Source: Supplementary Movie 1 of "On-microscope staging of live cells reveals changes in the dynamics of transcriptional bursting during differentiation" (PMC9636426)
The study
The authors follow transcription of the mouse α-globin gene Hba-a1 in single live cells during red blood cell differentiation. Mouse embryonic stem cells carry 24 PP7 loops in the first exon of one Hba-a1 allele and constitutively express the PP7 coat protein fused to GFP (PCP-GFP), which binds the tagged RNA. They are differentiated in embryoid bodies.

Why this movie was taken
It is one of four example cells (Movies 1-4), from day 6 of differentiation. (A) PCP-GFP in grey; the red circle gives the location of the transcription spot. Other GFP foci can occur in the cytoplasm and were not analysed. (B) Spot intensity from A, plotted from 0 to 60 min. (C) Maximum projections of anti-CD71, PCP-GFP and anti-Ter119 in the same cell; CD71 and Ter119 are surface markers used to stage the cell, imaged once after the time-lapse. (D) This cell's CD71 and Ter119 levels (red) among all cells (white circles). Spinning disc stacks of 30 slices, 0.5 µm apart, every 2.5 min for 1 h, 37 °C. No scale bar visible.

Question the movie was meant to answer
How does the intensity of the tagged gene's transcription spot behave over one hour in a cell whose marker levels are known?

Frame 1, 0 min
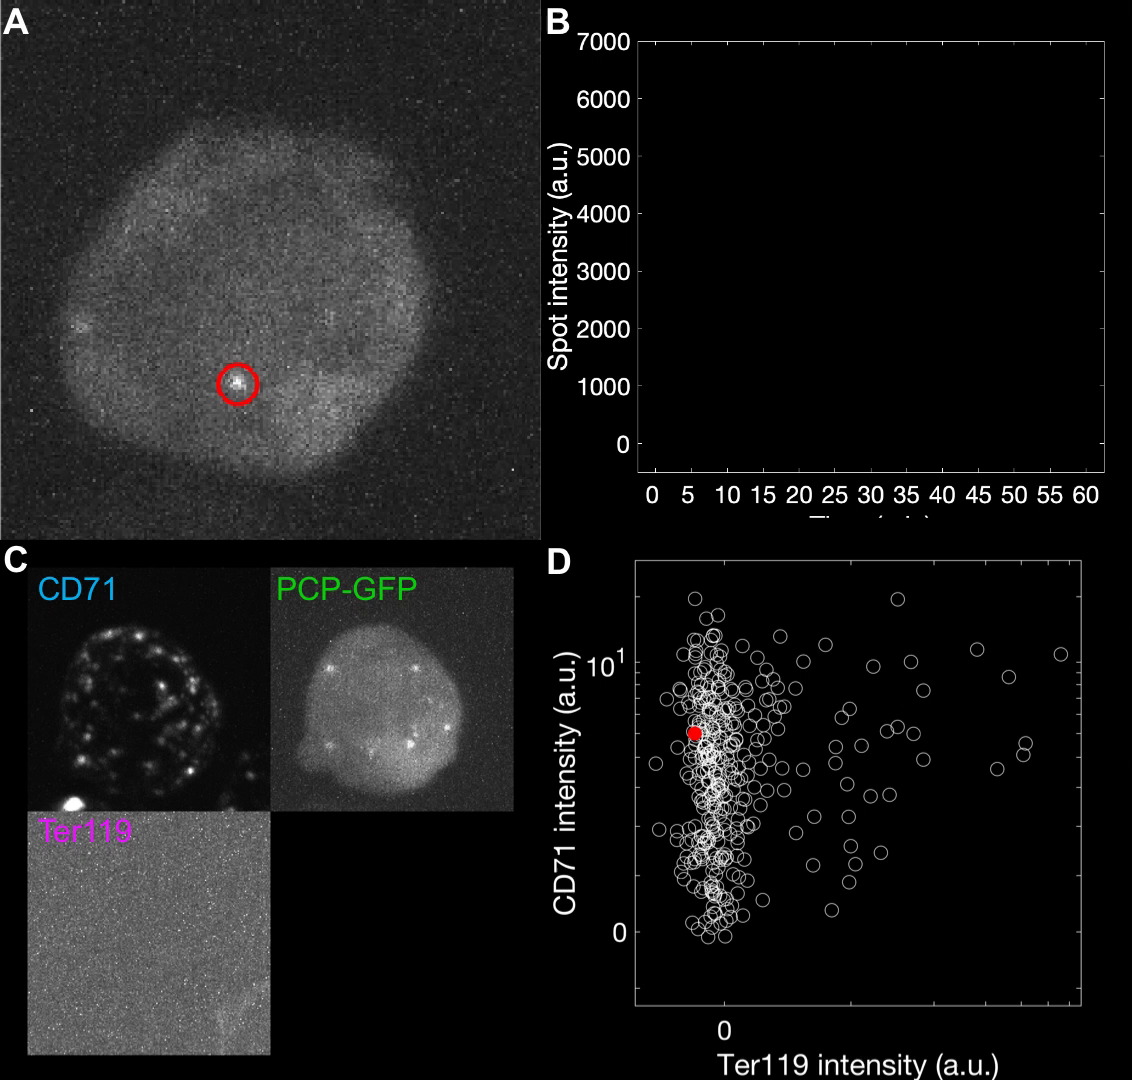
This erythroid cell is already transcribing its tagged α-globin allele as filming begins: PCP-GFP is concentrated in one compact focus, the circled transcription site, well above the diffuse signal of unbound coat protein. As RNA polymerase II passes through exon 1 of Hba-a1, the new RNA folds into 24 PP7 hairpins that PCP-GFP binds. The loops lie near the 5′ end, so each transcript is marked through most of its synthesis and until it leaves the gene. Spot intensity therefore tracks how many RNAs are held there, a balance of initiation against completion and release. The broad, dimmer interior is probably the nucleus. The fainter focus at the cell edge is probably cytoplasmic; because exonic loops survive splicing, it could contain mature mRNA, or simply clustered coat protein.

The staining done after filming places the cell early in differentiation. CD71, the transferrin receptor that erythroid cells raise to import iron for haem, is clearly present in puncta, while Ter119, a later marker, is at background. The scatter plot agrees, with moderately high CD71 among the sampled cells.

The intensity trace is still empty, so this frame shows an active gene but cannot say whether its output is steady or comes in bursts. The coming hour tests that.

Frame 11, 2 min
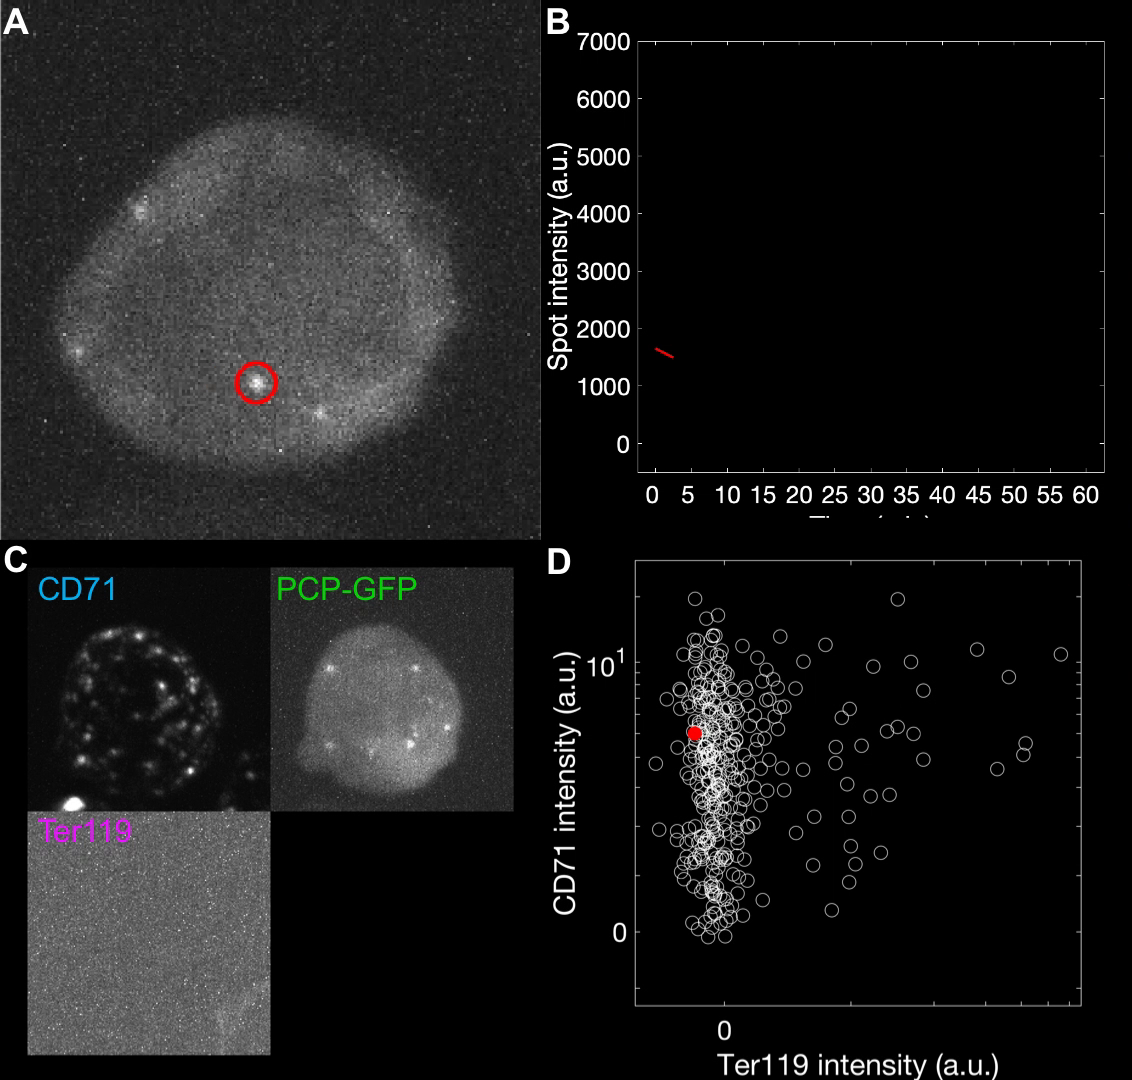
The tagged allele is still transcribing one sampling step later. Its spot stays compact and as bright as at the start, and the first trace segment falls only slightly, from about 1,650 to 1,500. Two measurements cannot separate a small excess of RNA release over initiation from measurement noise. The mouse α-globin gene is under 1 kb, with the loop array adding a similar or greater length. In a human β-globin reporter, polymerases moved at about 2.6 kb per minute and finished transcripts then stayed at the gene for about 2 min more (PMC4210818). If this gene behaves similarly, each RNA remains there for roughly 3 min, about one sampling step. Some RNAs seen at 0 min could therefore still be present, but without new polymerases the signal should have fallen to about a third, so initiation has probably continued.

The dim, rounded interior now stands out more clearly from a brighter rim, supporting its reading as the nucleus, with the active gene near its edge. Three foci lie in the cytoplasmic rim, two of them not evident before. They more likely moved into view as the cell shifted than formed as newly exported RNA.

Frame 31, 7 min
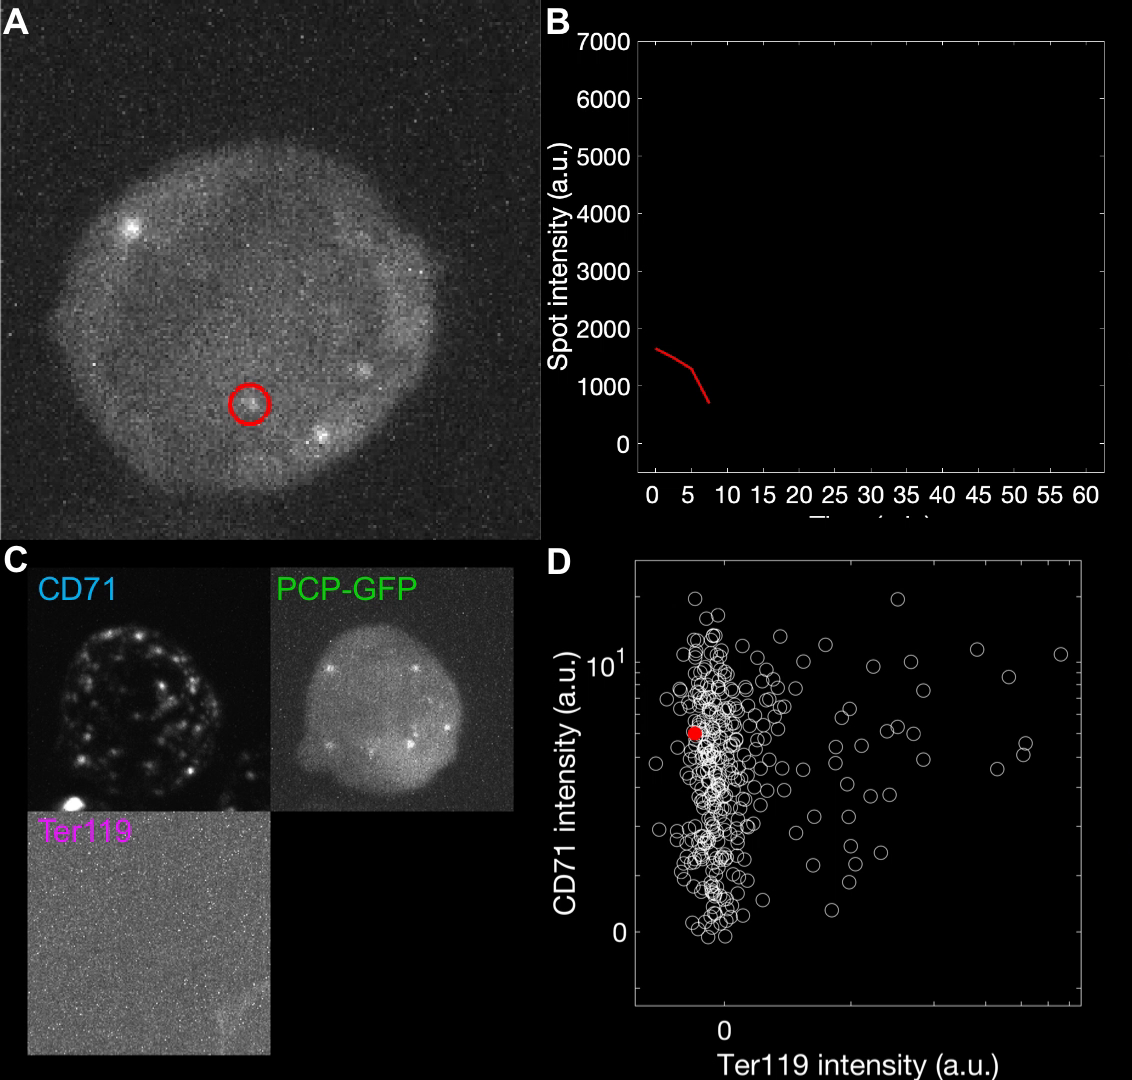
The tagged allele is losing nascent RNA faster than it makes it, so new initiation has probably slowed or paused while earlier transcripts finish and leave. The transcription spot falls from about 1,500 to 1,300, then drops to about 700 in the latest step, and the PCP-GFP focus inside the nucleus is less than half as bright as at 2.5 min. With three falls in a row, the small first dip now looks more like the start of a real decline than noise.

Bleaching is an unlikely cause, because two cytoplasmic foci brighten over the same minutes and the diffuse PCP-GFP stays similar. Those foci need not hold the RNA just released: movement through focus or clustering could also brighten them.

If RNAs stay at the gene for roughly 3 min, as in the β-globin reporter, a complete stop would still leave about a third of them after one sampling step. More than half remain here, which suggests reduced initiation or a stop that came late in the interval. Whether this is the end of a burst depends on whether the spot now disappears or recovers.

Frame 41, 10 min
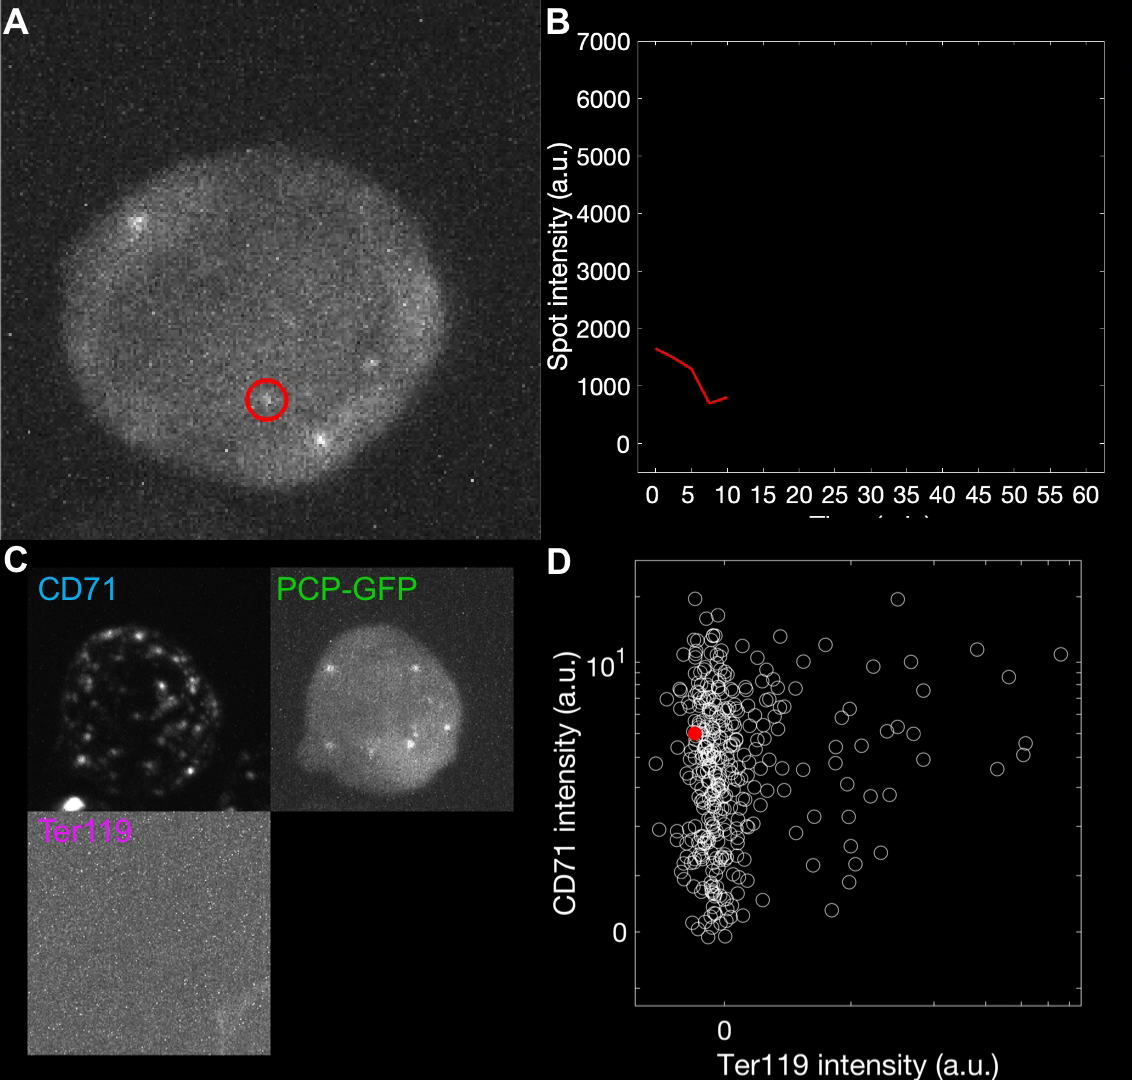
The tagged allele has stopped losing nascent RNA and now holds a small, roughly constant amount. The trace edges up from about 700 to 800, too small a rise to call renewed bursting, and a faint PCP-GFP focus persists at the transcription site.

This weakens one option from the last note: if initiation had stopped completely before that sample, release alone should have cut the signal to about a third by now. More likely, polymerases still start now and then and replace the RNAs that leave. The decline therefore looks like a drop to weaker output rather than a full switch to silence, though a brief off period between samples could be missed.

The cytoplasmic focus on the far side of the nucleus dims while the transcription spot changes little, so the two are not changing together. Movement through focus could explain that dimming.

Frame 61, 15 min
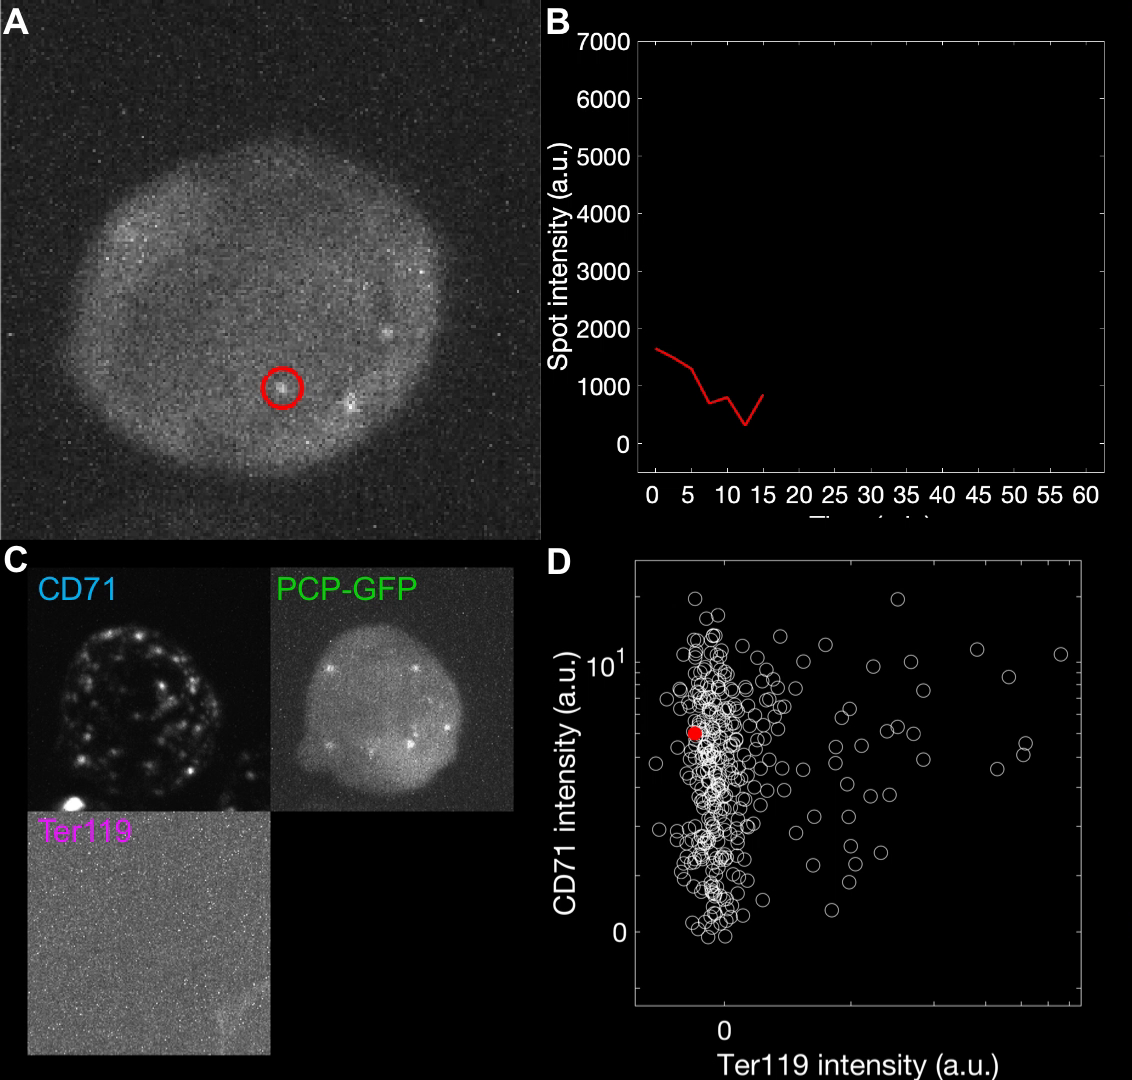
The tagged allele probably lost part of its nascent RNA and then made more, without emptying. The trace fell from about 800 to 300 at 12.5 min, then returned to about 850 by 15 min. The PCP-GFP focus changed in the same direction but less: at 12.5 min it was only about a fifth dimmer and still stood clearly above the nucleus, and by 15 min it was brighter than before. Released RNA would not be expected to return to the gene, so the recovery needs new polymerases to have started within the last step. Lingering finished transcripts cannot explain it. A fall to about 300 is roughly what slow release would leave if initiation stopped for one step, but the focus suggests a milder dip, so part of that single low value may be measurement noise.

The cytoplasmic focus across the nucleus brightened as the gene's spot dimmed, then vanished. Moving out of focus explains that loss more simply than RNA decay, especially as the cell also shifted.

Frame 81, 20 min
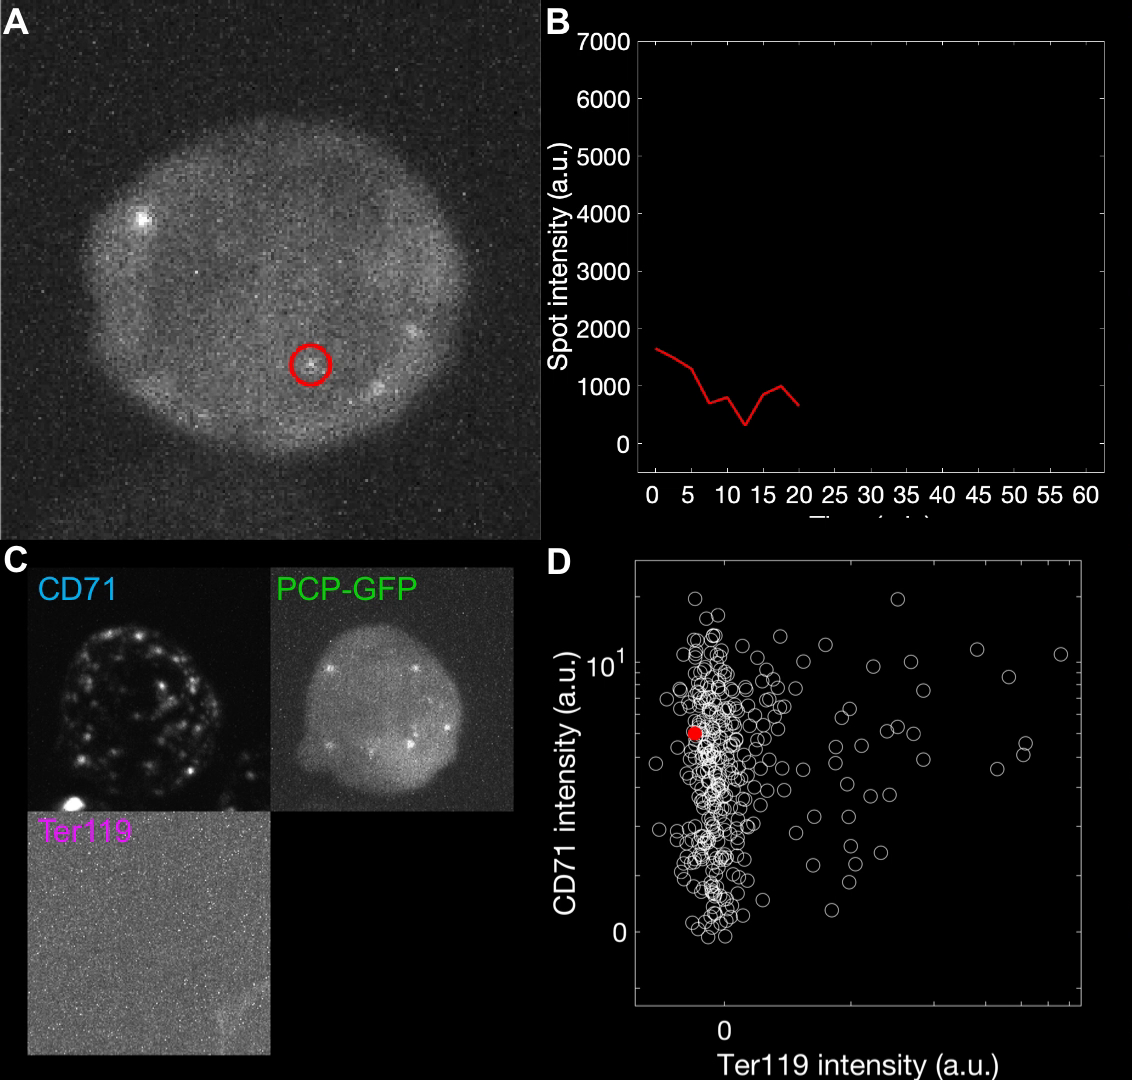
The tagged allele keeps transcribing weakly, with no new burst. Spot intensity rises a little further, from about 850 to 1,000 at 17.5 min, then slips to about 650 by 20 min, and a small PCP-GFP focus stays visible in the nucleus throughout. Two raised samples after the 12.5 min low make the recovery more believable. Even so, every other value since 7.5 min lies between about 650 and 1,000, so that low could be a brief gap in initiation or one poor measurement. Because RNAs that are not replaced should fall to about a third in each sampling step, holding this level probably requires polymerases to keep starting, only a few at a time.

The cytoplasmic focus across the nucleus is back at 17.5 min and remains bright, which supports the earlier view that it had moved out of focus rather than decayed. It outshines the transcription site, so a single newly released RNA is an unlikely source; an existing cluster of RNA or coat protein fits better.

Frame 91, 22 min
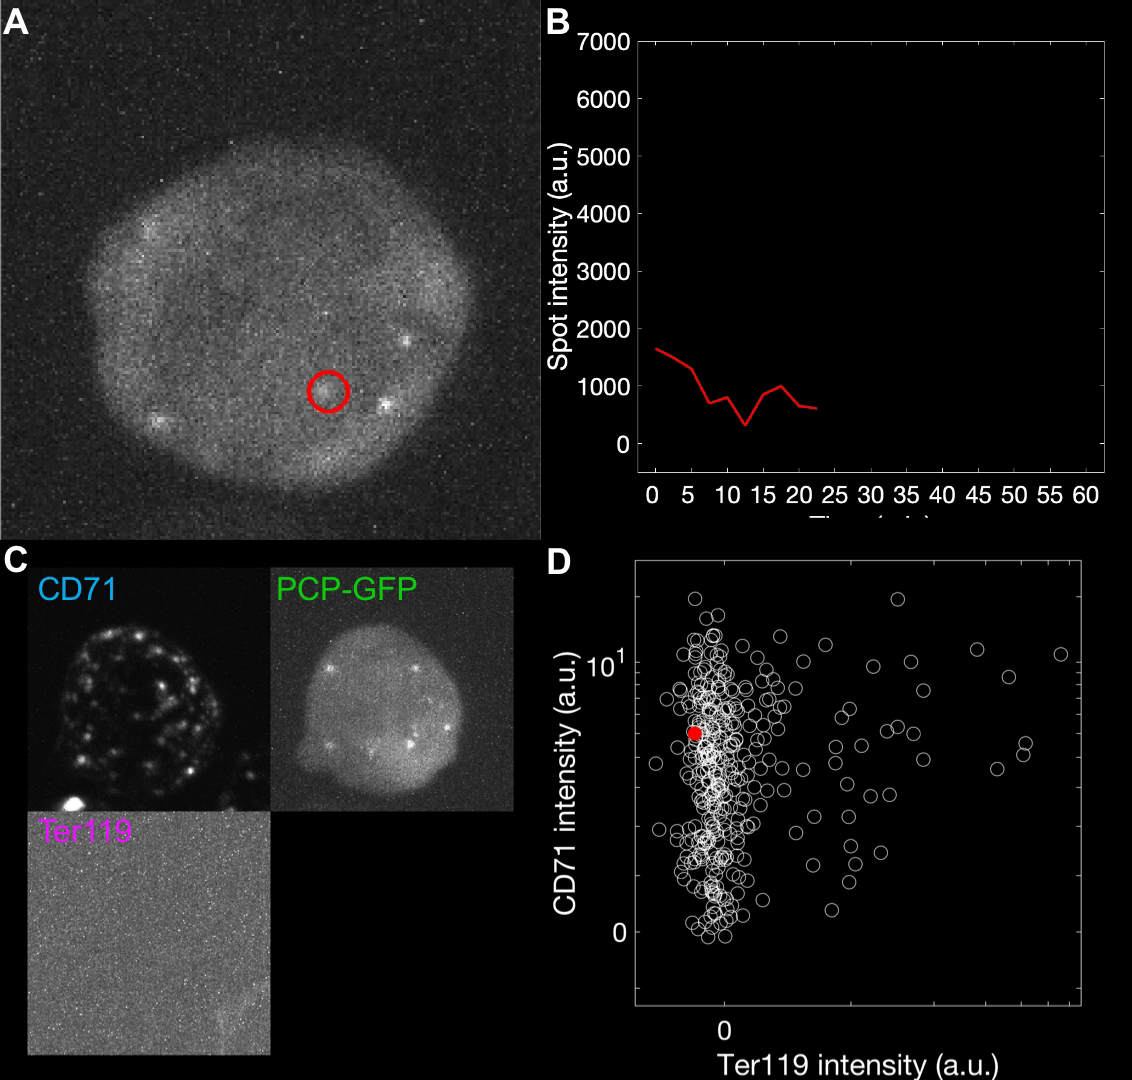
The tagged allele stays in its weak state: spot intensity barely changes, from about 650 to 600, well within the earlier scatter. PCP-GFP at the site is now a faint, blurred patch rather than a point, but with so little change in the trace, slight movement out of focus explains this better than RNA spreading away. The slide from 1,000 at 17.5 min has levelled off without emptying the site, which fits polymerases still starting a few at a time, though slow release remains possible.

The cytoplasmic foci change far more than the gene. The bright one across the nucleus nearly fades, two near the gene sharpen, and another appears in the rim as the whole cell shifts and changes outline. Such opposite changes within one step suggest the cell turned or moved through the imaging plane, rather than a wave of RNA export, which the gene's low output makes unlikely anyway.

